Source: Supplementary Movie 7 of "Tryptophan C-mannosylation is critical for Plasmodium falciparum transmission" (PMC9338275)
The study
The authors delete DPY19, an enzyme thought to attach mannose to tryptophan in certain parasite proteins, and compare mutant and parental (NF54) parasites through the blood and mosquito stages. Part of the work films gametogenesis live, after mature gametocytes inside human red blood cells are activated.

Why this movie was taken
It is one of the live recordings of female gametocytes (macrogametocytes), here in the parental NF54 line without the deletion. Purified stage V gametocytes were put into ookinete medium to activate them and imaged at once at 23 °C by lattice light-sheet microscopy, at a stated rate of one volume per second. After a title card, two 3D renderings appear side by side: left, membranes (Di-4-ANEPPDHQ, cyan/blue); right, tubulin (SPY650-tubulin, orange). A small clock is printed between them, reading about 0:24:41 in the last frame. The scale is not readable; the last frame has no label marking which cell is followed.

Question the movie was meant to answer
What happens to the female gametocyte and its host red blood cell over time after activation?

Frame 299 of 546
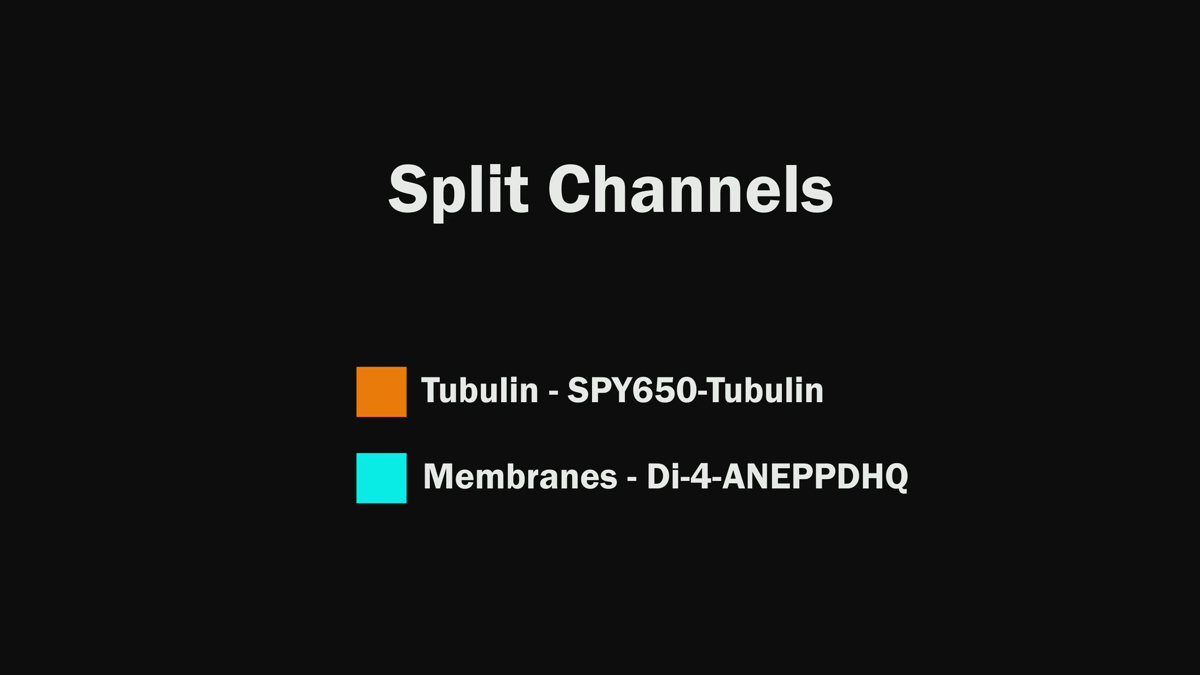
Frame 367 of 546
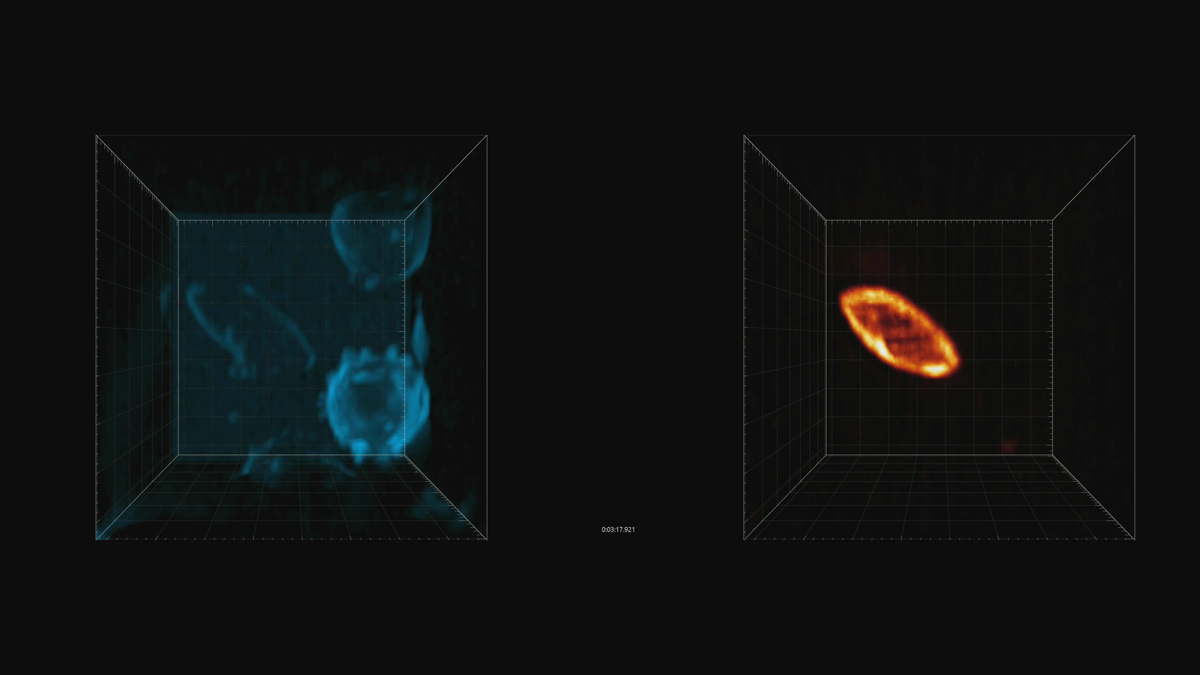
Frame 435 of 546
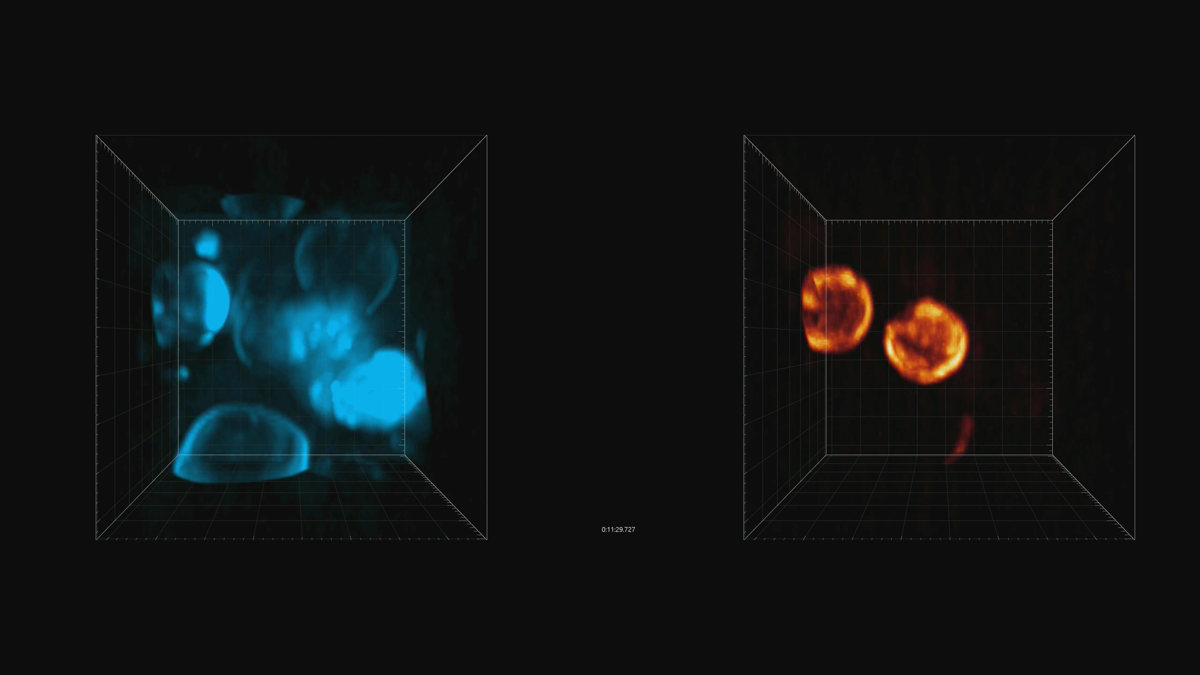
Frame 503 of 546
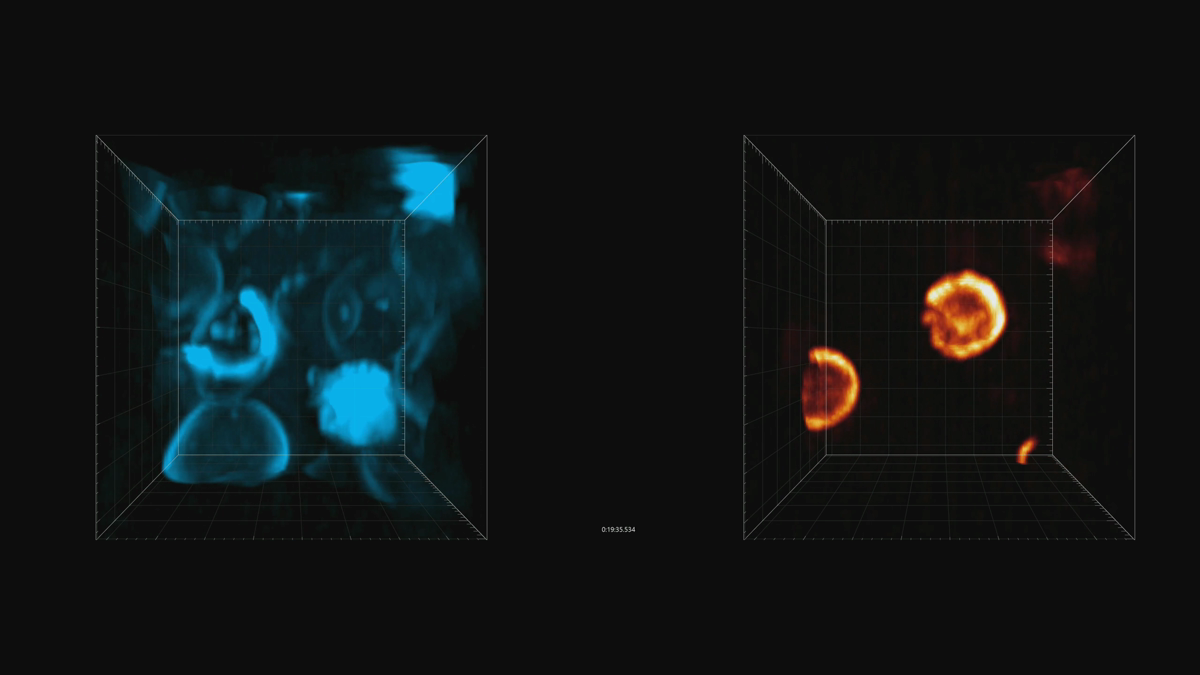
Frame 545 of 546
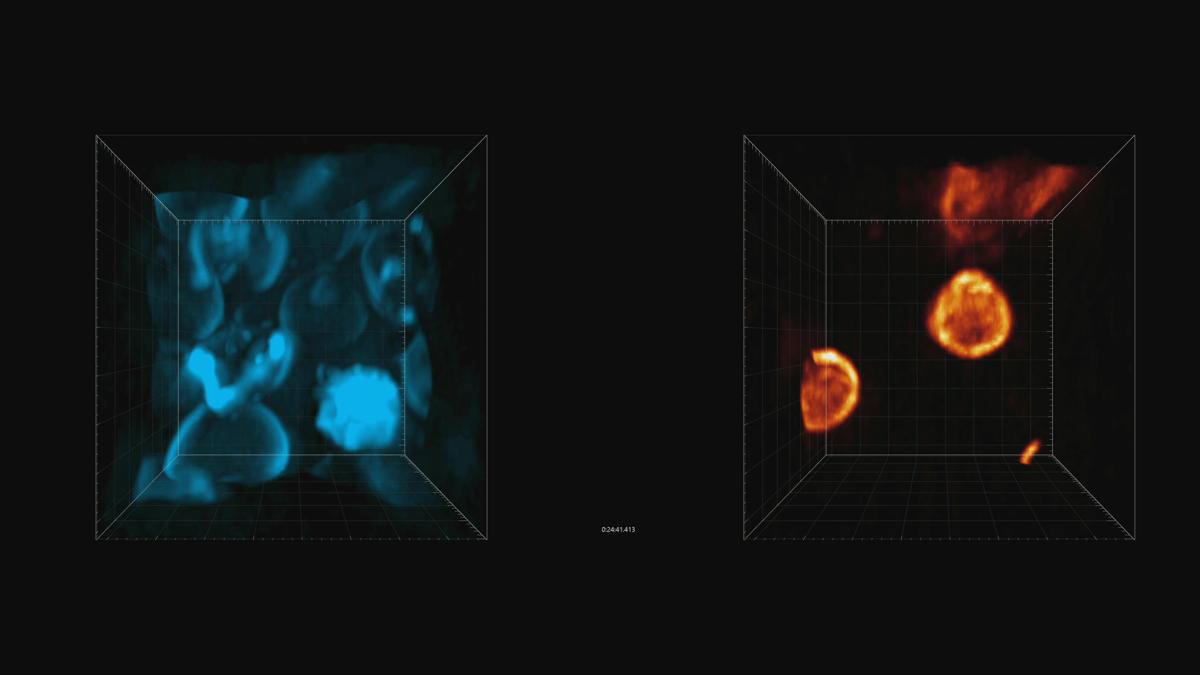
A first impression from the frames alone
The 'No Egress' female may carry too little visible membrane for a whole surplus red cell membrane. Seen: after rounding, her outline is thin, about as faint as an uninfected red cell rim, and no stronger than the second gametocyte's outline after its cap has come off. The only visible surplus is a fold about 3 µm long, later a flap or bead. Inference from my measurements: uninfected cells 5.5-6 µm across against her 4.6 µm give roughly 1.4-1.7 times her surface area. A complete, close-fitting red cell membrane should therefore be folded, doubled or brighter in places, as the neighbour's envelope was. Either her host lost membrane earlier, or the surplus is hidden in tight folds, or part of the outline is her own surface and the host membrane is already partly gone. The slack membrane beside her at 2:30-4:48 favours a host membrane at the start. 'Failed egress' could therefore include an unnoticed early or atypical loss. Perspective rendering and unequal depth limit the size comparison.

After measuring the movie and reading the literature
A thin outline does not show membrane loss
The female malaria parasite labelled as failing to leave her red blood cell really has a thin, faint outline, but the one comparison female that had not yet left her host looked much the same, and membranes at the top and bottom of cells hardly show in these renderings, so this movie cannot show that host membrane is missing.

The question was whether the female labelled 'No Egress' has too little membrane to be inside a whole red blood cell, so that her failed egress might hide an earlier loss of the host. The decisive test, a host-specific surface label or the raw volumes, is not available. What follows shows that the evidence for a shortage fails; that she is intact is inferred.

The basic sight is real in this one cell. Once round, she has a thin rim of 90-116 display units on her left and right, close to a faint uninfected cell (83-102) and slightly above the neighbour after it loses its cap (65-88).

Three steps of the argument fail. First, her rim shows only on the left and right. Top and bottom lie near background, and this stays fixed in the image while her flap moves. Most uninfected cells measured in Movie 6 and the upper-right cell here do the same, though the lower-left cell does so only in part. Any top of a slack membrane would be hidden. The cause was not tested. Second, the surplus exceeds one short fold: a two-sided skirt stands off her tubulin outline during rounding, and pleats or a bead persist later. Third, sizes are unsafe, because the box is drawn 1.7 times wider at the front than the back.

The best available control is the one labelled female in Movie 6, which later leaves her host. Before egress she has only a small flap and a close rim. In the membrane-only panel she reads 142-172 against 142-156 for nearby circles, in 4 of 4 frames. An unshed host membrane therefore need not look folded or bright. After egress her merged-view rim falls to 96-120, against 132-190 for a red cell, beside a bright pole (3 of 3 frames); the split view confirms this on one side in only two frames. The Movie 7 female never shows such a pole or an abrupt fall.

Against my reading, her rim dims by about 20% while one front uninfected cell stays steady, her faint comparator leaves early, and enlargement proved an unclean sign of egress because the Movie 6 female fits larger before the egress label. Gradual partial loss therefore keeps about 10%.

Fig. 4g shows this same cell as one of 26 failed events, scored by eye, and the authors say their dye could not follow the vacuole membrane. Earlier work with WGA or Band 3 labels found rounded parasites still enclosed. I conclude that the shortage is mainly a display effect; nothing biologically new remains.

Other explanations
1. Early or atypical loss of part of the host membrane, about 12%. For: the 20% lateral decline; rim close to the uncapped neighbour's. Against: no abrupt step, bright attached pole or net enlargement; skirt, then pleats, remain attached. Frames 421-435 were occluded by debris, so a brief event there would be missed, though the rim is the same before and after (104, 103).
2. Host membrane already lost before imaging, about 5%. For: the rim is faint (59-67) while she is crescent-shaped. Against: a slack membrane stands away from the tubulin outline in frames 370-405, and the rim is brighter after rounding.
3. Vacuole membrane gone but red cell membrane kept, about 3% as the sole reason for faintness; it can also coexist with the best explanation. Not testable; the authors say their label could not follow it.
4. Remaining 5%: something else, such as stain differences between cells. The neighbour before cap loss (126-228) is a poor yardstick, because uninfected cells also differ about two-fold (83-102 against 172-194, one cell each).

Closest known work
Nearest: PMC4194377 (opened, passages read): spherical P. falciparum gametes scored intracellular or egressed by presence or absence of pre-applied WGA on the red cell surface. Same question with a host-specific label that this movie lacks.
PMC5104695 (opened, passages): rounding P. falciparum gametocytes still surrounded by Band 3-positive red cell membrane; MTRAP-null parasites stay wrapped. Same inferred state, shown with specific markers in fixed cells.
PMC5824807 (opened, passages): P. berghei females: vacuole vesiculation, single pore, then red cell membrane vesiculation beside the gamete. Resembles the bright pole in Movie 6, absent here; different species and imaging.
PMC8853644 (opened, passages): incomplete and failed egress in live P. falciparum males with WGA.
PMC7881160 (title and opening only): linear dichroism imaging, a lead for the left-right bias, not a test.
What is left as new: nothing biological, only a caution about reading membrane amount from these renderings.

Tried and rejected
Whole-outline intensity was rejected because top and bottom fall near the display floor. Absolute size ratio was rejected because of perspective. Movie 7 frames 421-435, about 501-520 and 538 are contaminated by debris. Movie 6 merged frames 128-150 were set aside because neighbours touch the female; they go against enlargement as an egress sign. Split-view red cell circles after frame 400 lock on to partial edges and were not used. Second-gametocyte fits are poor because the volume edge cuts it. Outer-pixel counts in a check were rejected at frames 454 and 527-544. Checks failed; 31 gave box geometry only.

